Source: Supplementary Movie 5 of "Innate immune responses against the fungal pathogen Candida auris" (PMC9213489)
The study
The authors compare how two human fungal pathogens, Candida auris (mainly strain BJCA001) and Candida albicans (SC5314), interact with mammalian host cells and the innate immune system, in cell culture and in mice.

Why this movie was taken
It is one of a series in which live yeast of either species is filmed with different human epithelial or endothelial cell lines. Here C. auris is co-incubated with HUVEC (human umbilical vein endothelial cells); a matching movie uses C. albicans. The strain is not stated for this movie but is probably BJCA001. Single grey-scale panel, apparently transmitted light; no fluorescent marker is described, and the frames have no labels, clock or scale bar. Total time 5 h; playback is 20 frames/s with 1 s of video equal to 20 min, so about 1 min per frame (300 frames). The magnification for this movie is not given.

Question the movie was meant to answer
How do C. auris cells and the endothelial cells behave together over 5 h, and are any fungal cells taken up by the host cells?

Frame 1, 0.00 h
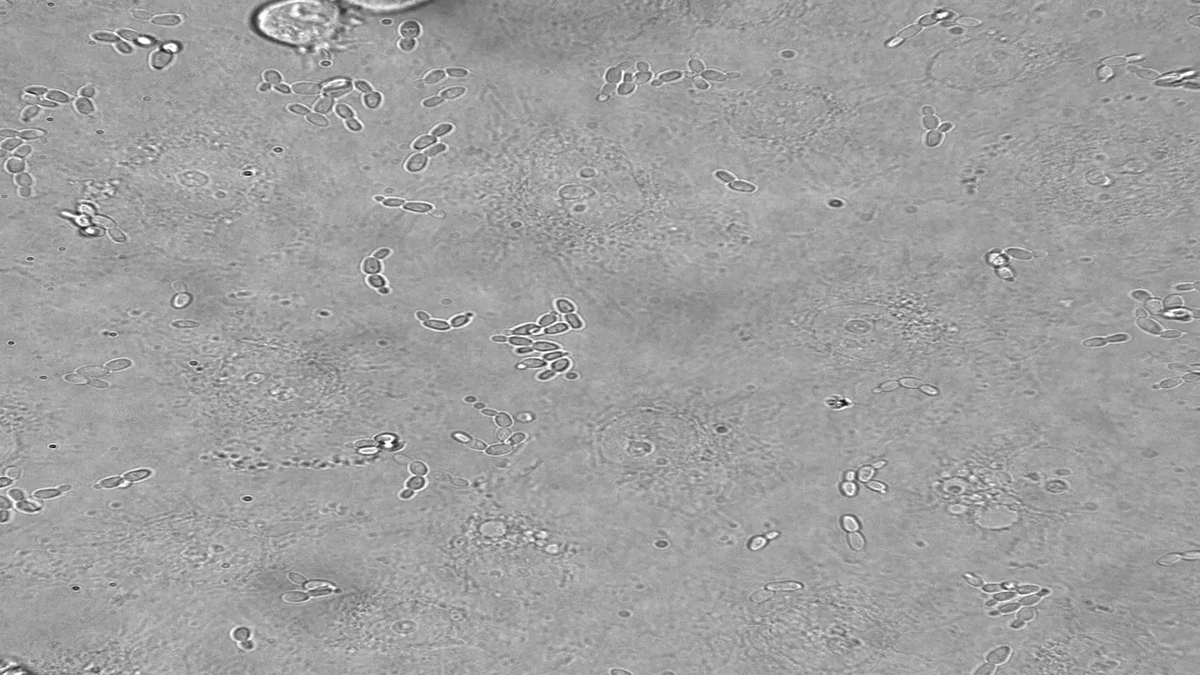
The system pairs a sheet of human umbilical vein endothelial cells with live *Candida auris*, a yeast that must cross endothelium to move between blood and tissue. The endothelial cells are very flat and thin at their edges, so their borders barely show. Each is recognised by an oval nucleus with nucleoli, surrounded by granular cytoplasm rich in organelles and vesicles. Endothelial cells are not professional phagocytes, but in other work *C. albicans* hyphae trigger their own uptake by binding endothelial N-cadherin through the invasins Als3 and Ssa1 [PMC2978716]. *C. auris* usually grows as budding yeast, so the movie asks whether it is engulfed, or simply multiplies on or beside the host cells.

At the start the fungus is already proliferating: many oval cells carry small buds, and most sit in pairs, short chains or small clusters of mothers and daughters that have not come apart. None forms a clear hypha. Most endothelial cells are well spread and look intact, although two, one near the lower edge and one at the right, already hold clear vacuoles, and a rounded cell at the upper edge is poorly attached, possibly dying or dividing. Many yeast lie over thin host cytoplasm or between cells, but transmitted light cannot separate lying on top from being inside, and no uptake is evident yet.

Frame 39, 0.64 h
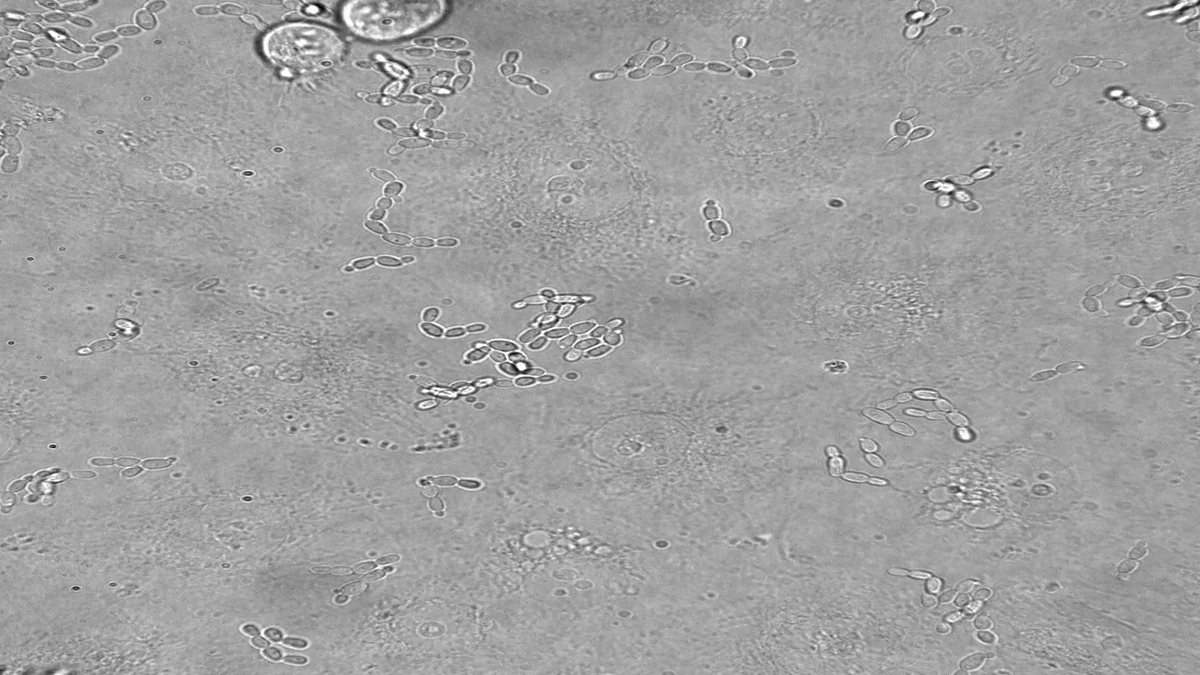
The yeast keep budding on the endothelial layer: small buds swell toward mother size, new ones appear, and daughters stay joined, so pairs and trios become longer, branched chains. Growth alone does not explain the larger groups. Chains shift and turn by several cell lengths and meet their neighbours, and the central cluster expands partly as nearby chains join it. *C. auris* has no motility, so medium flow or jostling by growth probably moves these chains. Their mobility over host nuclei that mostly shift by less than one yeast length suggests that these yeast are loosely attached and outside the cells. No hyphae or engulfment are evident.

Most endothelial cells stay spread, and the vacuolated ones keep their vacuoles while the lower one crawls slowly sideways. A row of dark granules along the edge of the left-hand cell begins to bunch at one end, probably vesicles or debris gathered by the cell's own surface or cytoskeletal movement. The rounded cell at the upper edge, beside a second one, repeatedly lengthens and withdraws thin spikes: long at about 0.28 and 0.48 h, only a short fringe at 0.38 and 0.64 h. Such changing protrusions are probably actin-based filopodia, making an already dead cell less likely, although retraction fibres remain possible. They do not visibly capture a yeast.

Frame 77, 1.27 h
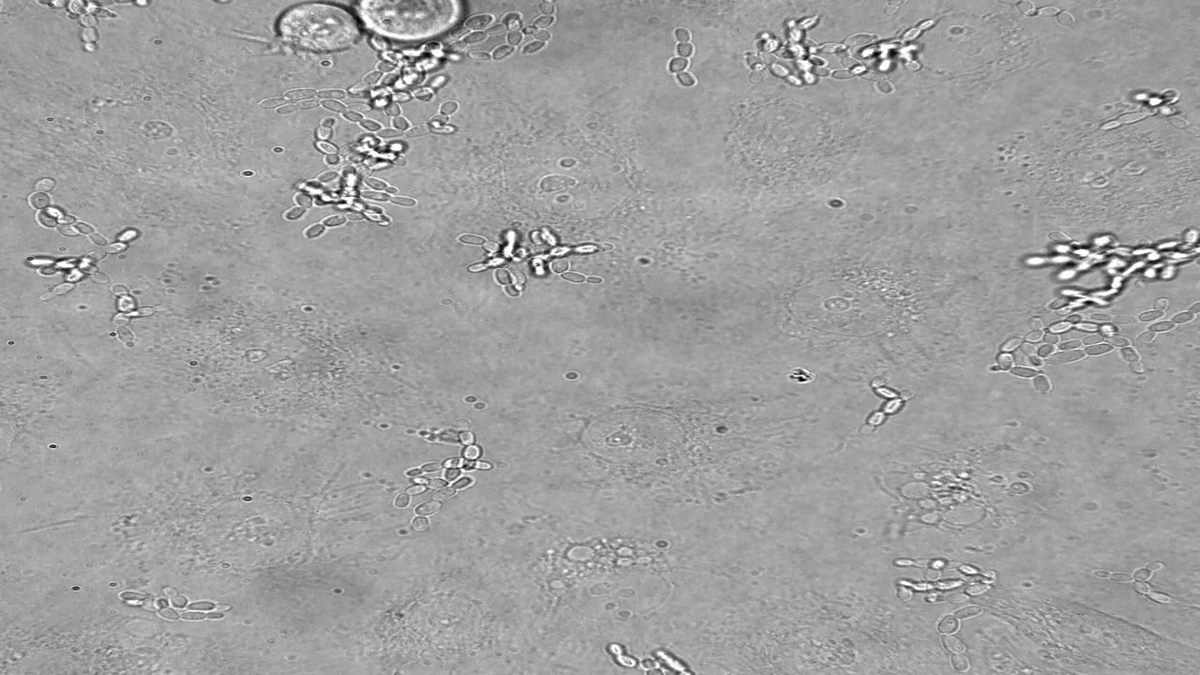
The yeast are now building three-dimensional clumps, as budding continues and daughters stay attached. Branching chains fold into compact groups, and many of their cells turn bright and blurred, which probably means they rise above the focal plane. In other work, *C. auris* forms lasting clusters when daughters fail to separate, and dispersible aggregates through a surface adhesin [PMC10957086]; retained daughters clearly contribute here, while adhesion between chains remains a guess.

The clumps still move. The central cluster, which had grown by joining, splits after about 0.85 h; one part drifts toward the chains below the rounded host cells and piles up with them, while the other compacts on its own. At the right, a large raised clump comes into view, and a long arched chain that lay beside the right-hand vacuolated cell drifts to it by about 1.15 h. Most host nuclei hardly move, so these yeast are loosely held and extracellular. No hyphae or uptake are evident.

The spread endothelial cells look intact but not idle. The lower vacuolated cell has crawled about three yeast lengths since the start, and the granule row of the left-hand cell has drawn into one compact cluster by about 0.95 h. The rounded pair stays rounded, making ordinary mitosis less likely. The smaller one again shows long thin processes, by 1.27 h directed away from the nearby yeast, so they give no sign of targeted capture.

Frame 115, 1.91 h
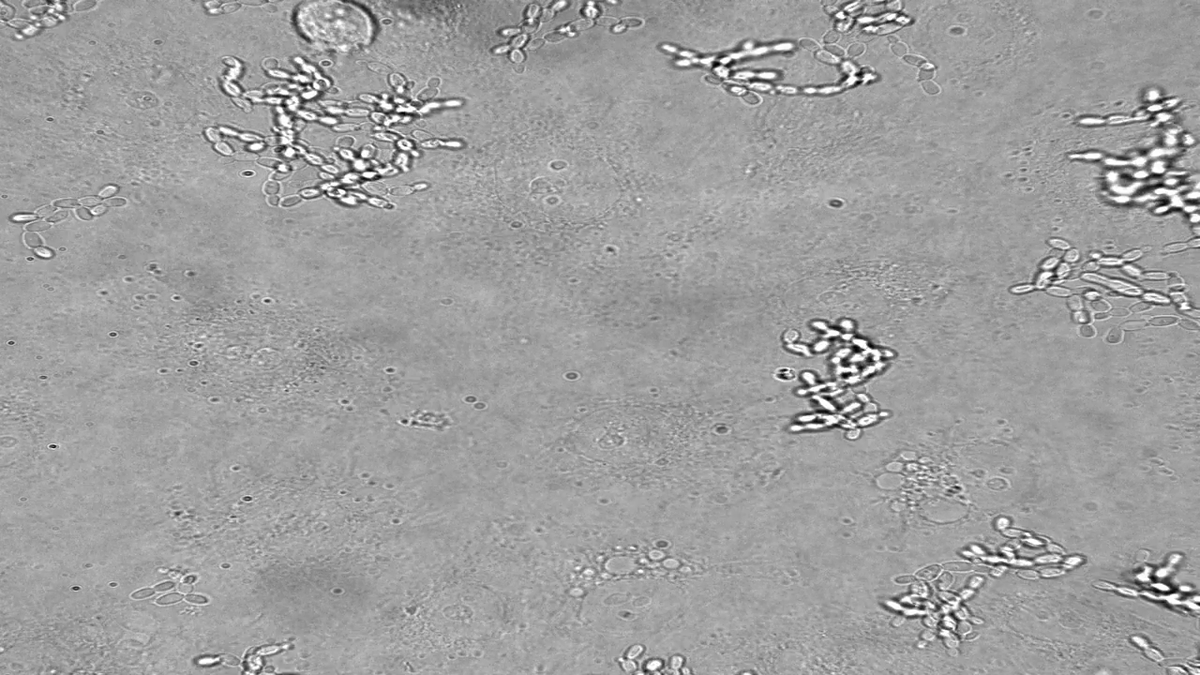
Aggregation is now outpacing budding as the main way the *C. auris* clumps enlarge. The compact central clump rejoins the chains below the rounded host cells by about 1.5 h, and a smaller chain group crosses the layer to reach them by about 1.8 h. Another large clump enters from below and passes near a vacuolated endothelial cell. The host nuclei hardly shift meanwhile, so fluid motion probably carries these loosely attached clumps. Repeated joining is consistent with yeast-to-yeast adhesion, but entanglement of branched chains could also hold them together.

Budding continues in the flatter colony at the right, which travels much less and may adhere better to the endothelium. One cell there looks elongated, though it could be two overlapping cells; no clear hypha forms.

The larger cell of the rounded pair loses its bright rim from about 1.5 h and leaves a faint outline in place until about 1.67 h, so it has probably flattened rather than torn free. The smaller one makes the closest host approach so far: between about 1.62 and 1.69 h it pushes thicker processes out to the nearest yeast chain. No yeast is seen being drawn in, so this contact is not uptake. The spread endothelial cells remain intact, and the vacuolated ones persist.

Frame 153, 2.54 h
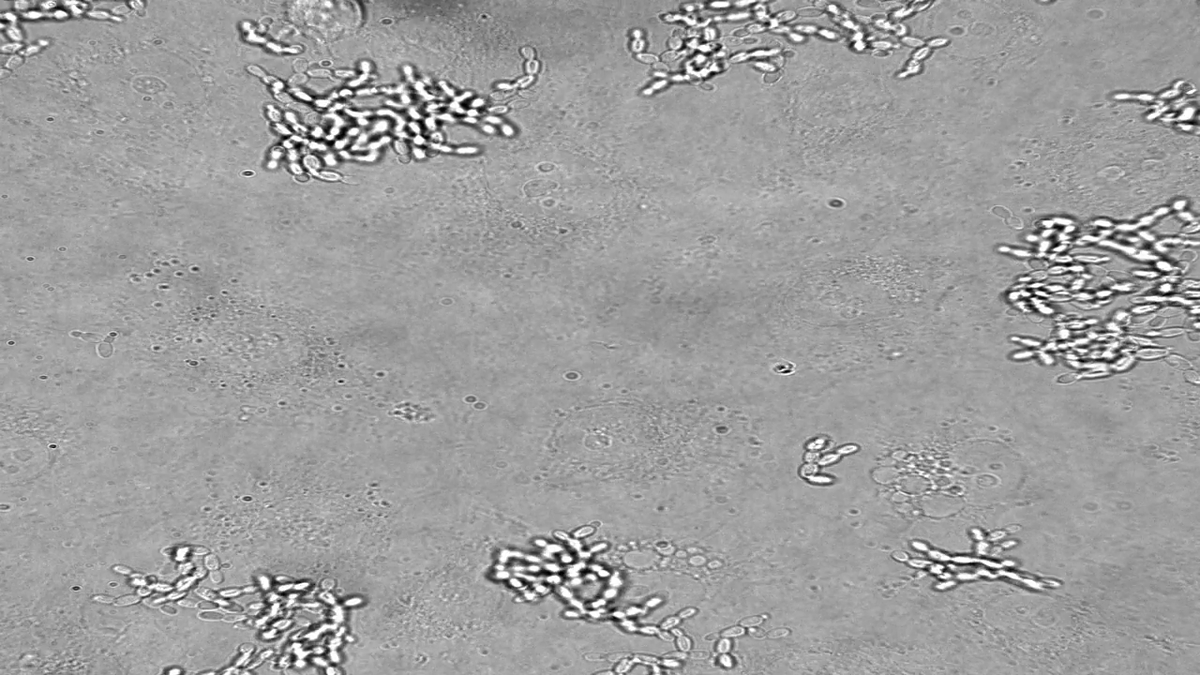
The right-hand *C. auris* colony now acts as an anchor that collects drifting clumps, supporting the idea that it adheres better to the endothelium. Separate groups lie beside it at about 2.1 h, and by 2.5 h they have packed into one dense aggregate, far faster than budding could build it. The small colony at the lower left gains a much larger clump in the same way. Firmly held yeast probably stop mobile chains through yeast-to-yeast adhesion or entanglement. Meanwhile, the open chains below the rounded host cell fold into a compact mass by 2.1 h and then stay roughly in place.

Other clumps remain mobile: the central one leaves its site, and another enters from below and comes to lie against the lower vacuolated endothelial cell. This contact is not evidence of uptake, because the clump arrived by drifting and its yeast remain connected.

The endothelial cells stay spread, but their vesicles change. In the right-hand vacuolated cell, vesicles that were small at the start have swollen into several more clear vacuoles by about 2.3 h, and dark granules around the left-hand nucleus have become more numerous. Endosome or lysosome swelling and lipid storage are possible; nothing here shows that the yeast cause it. The remaining rounded cell slowly loses its bright rim while its outline stays, which again suggests flattening. The yeast form no clear hyphae.

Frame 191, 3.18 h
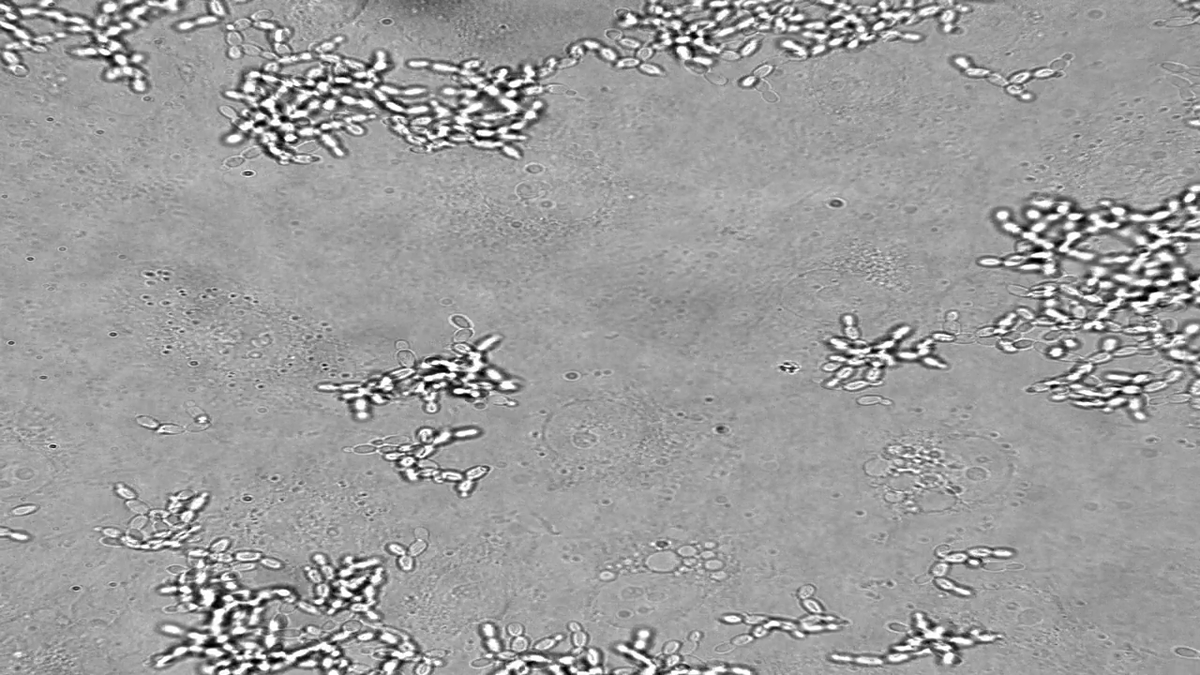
The drifting *C. auris* clumps now break and reattach, so the bonds between branches can be weaker than those joining mother and daughter. The clump lying against the lower vacuolated endothelial cell lifts away from about 2.76 h and splits in two by 2.86 h. One half crosses to the edge of the anchored right-hand colony by about 3.2 h. The other moves up past the central host nucleus, bunches with a neighbouring chain group, then separates into a dense clump and an open chain. Its departure confirms that this clump was outside the cell. The vacuoles it uncovers have been there from the start, so this clump did not cause them by entering, although several small ones have swollen.

The right-hand and lower-left colonies keep capturing arrivals while their own cells bud. The mass below the rounded host cell opens into two linked lobes, so it is less compact than before.

The rounded host cell fades gradually, leaving a faint outline at about 3.0 h and almost nothing by 3.18 h. It probably flattened and partly slid out of view, since its outline dimmed in place instead of vanishing at once. Spread endothelial cells remain intact, with no hyphae or uptake evident.

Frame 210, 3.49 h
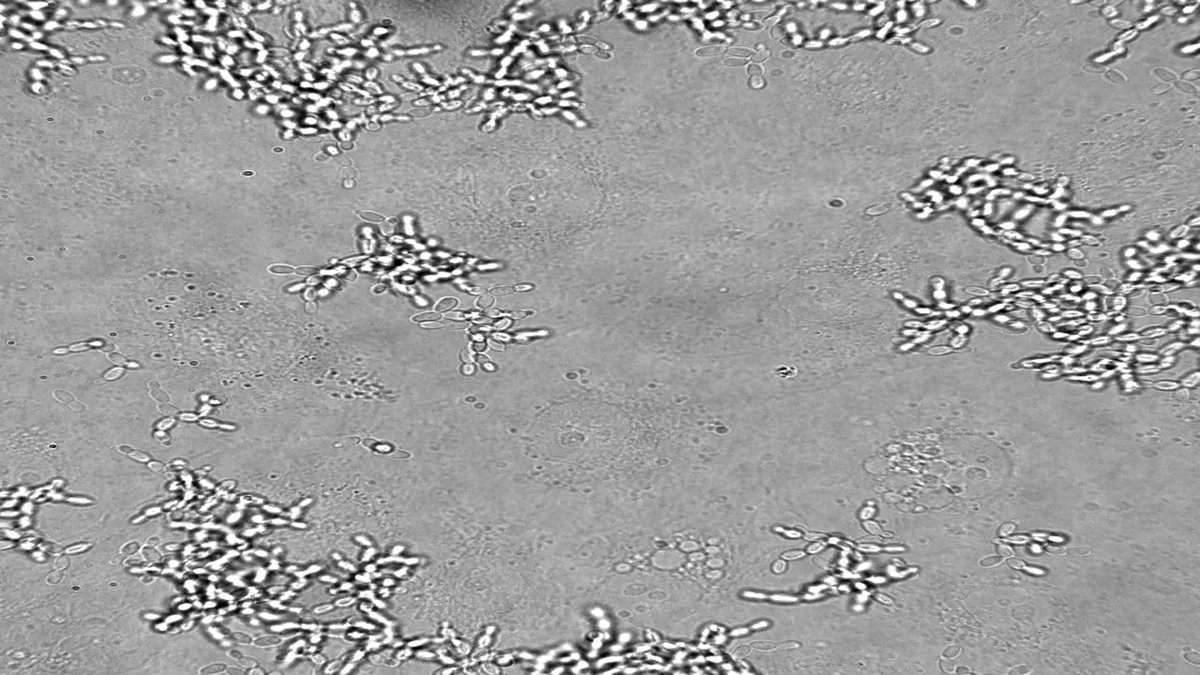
The *C. auris* network keeps reorganising, and the right-hand colony proves to be only partly anchored. Its upper part loosens from about 3.28 h, then pulls away and folds into a compact clump by 3.44 h, while the lower part stays and joins the small clump beside it. This fits a few firmly held yeast supporting a loosely linked upper mass, so my earlier picture of the whole colony as an anchor was too simple.

The central clump shifts most before 3.28 h, then slows. The open chain behind it comes apart, regroups and reaches its lower edge by 3.44 h. Two branches below the vacuolated endothelial cells also merge, and the upper mass gains chains while its lobes stay thinly linked. Budding continues, without clear hyphae.

The departing central clump re-exposes the cluster of granules that gathered beside the left-hand cell within the first hour. They are much smaller than yeast and look unchanged by the clump's passage, so they are not fungal debris it left behind; lysosomes or lipid droplets are possible. The endothelial nuclei and vacuoles persist in place, with no uptake evident.

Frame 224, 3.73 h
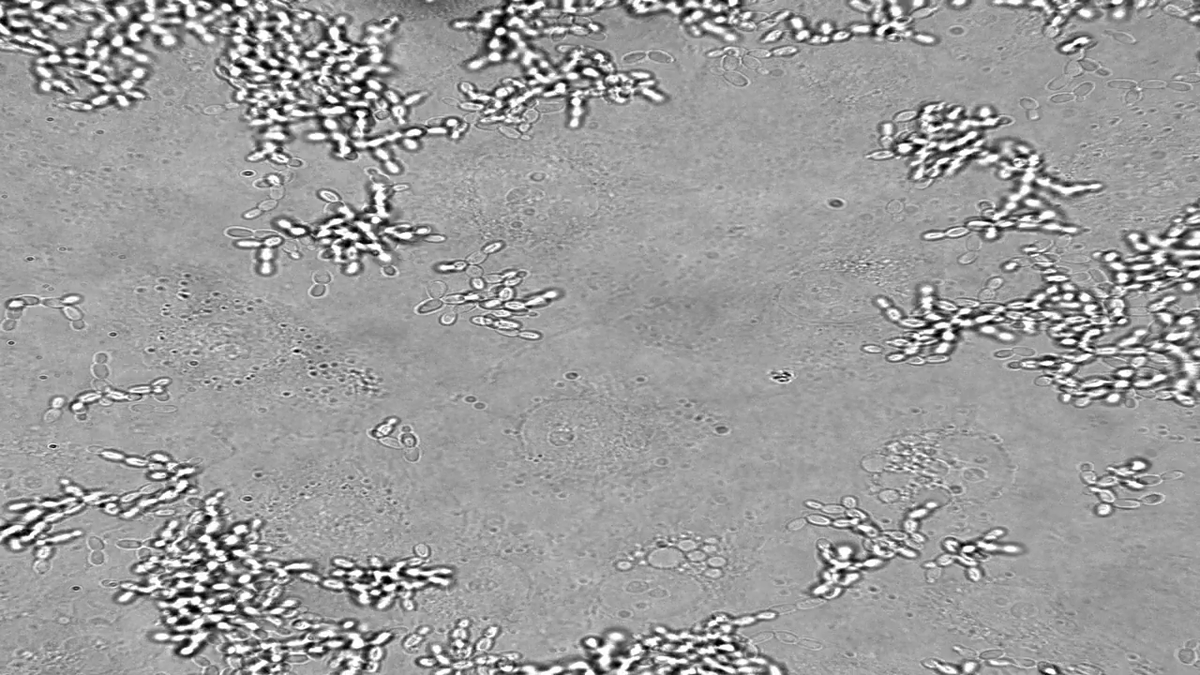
Breakage now outweighs joining among the mobile *C. auris* clumps, so they shed small groups that could seed growth elsewhere on the endothelium. The central clump edges toward the upper mass, then loses its left arm between 3.70 and 3.73 h. A separate two-cell group also appears beneath it, probably shed as well. A split within minutes is too fast for growth, and drag probably parts weak contacts between branches, although late mother–daughter separation could create such weak points.

Below the vacuolated endothelial cell, the branched clump shifts, then divides by 3.70 h, while its small neighbour drifts away. The clump that left the right-hand colony opens into two linked lobes, so its compaction was temporary. Joining continues at lower left, where upper branches of the colony swing across to the edge group.

The endothelial nuclei, vacuoles and granule cluster stay in place, so the host layer does not share this motion. The yeast form no clear hyphae, and no uptake is evident.

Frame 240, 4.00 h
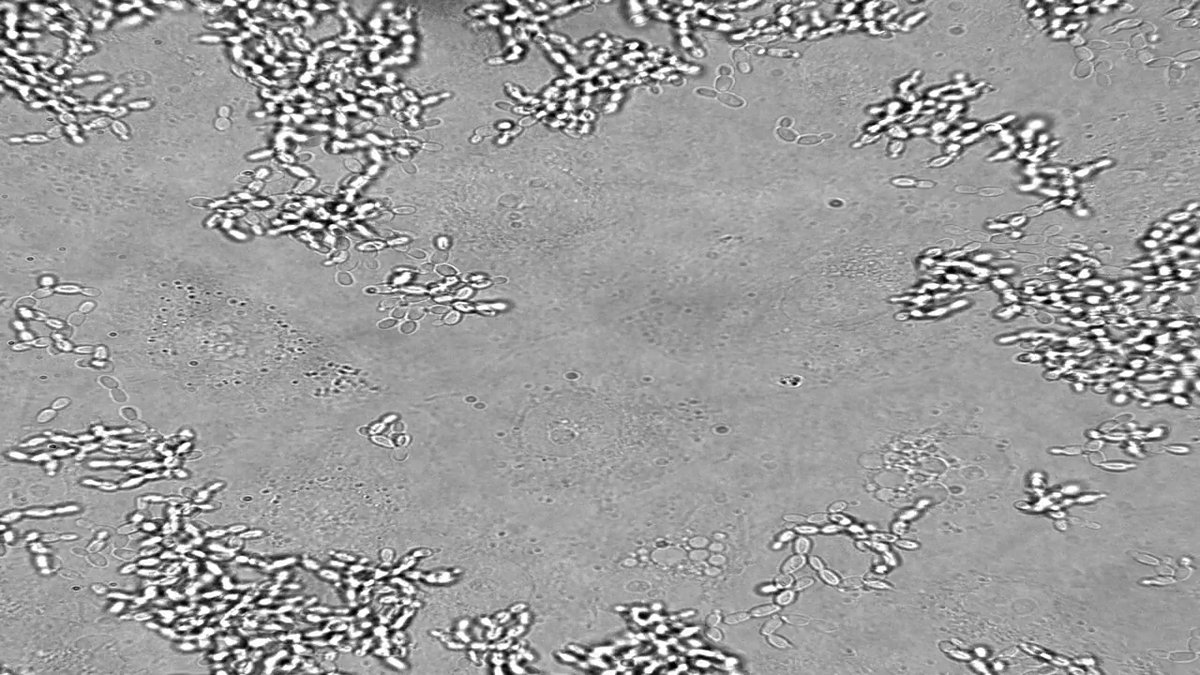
Joining regains the lead in the larger *C. auris* masses. A chain bridges the central clump and the upper mass by 3.78 h, and two chains link them by 4.00 h. The right-hand colony and its upper neighbours also close their gaps into a denser mass, probably through yeast-to-yeast contact plus continued budding. My last note's emphasis on breakage therefore described a short phase.

Small groups still separate at the margins. Cell pairs lie free between the right-hand colony and the two-lobed clump above it, and the edge group at lower left draws away from its colony. Below the vacuolated endothelial cell, the branched clump opens into a loop after 3.91 h while its small neighbour drifts off, showing how loosely folded these chains are.

One small yeast group left of the central host nucleus barely moves, which fits attachment to the endothelium; it could be internalised, but transmitted light cannot show that. Host nuclei and vacuoles remain in place, and no clear hyphae form.

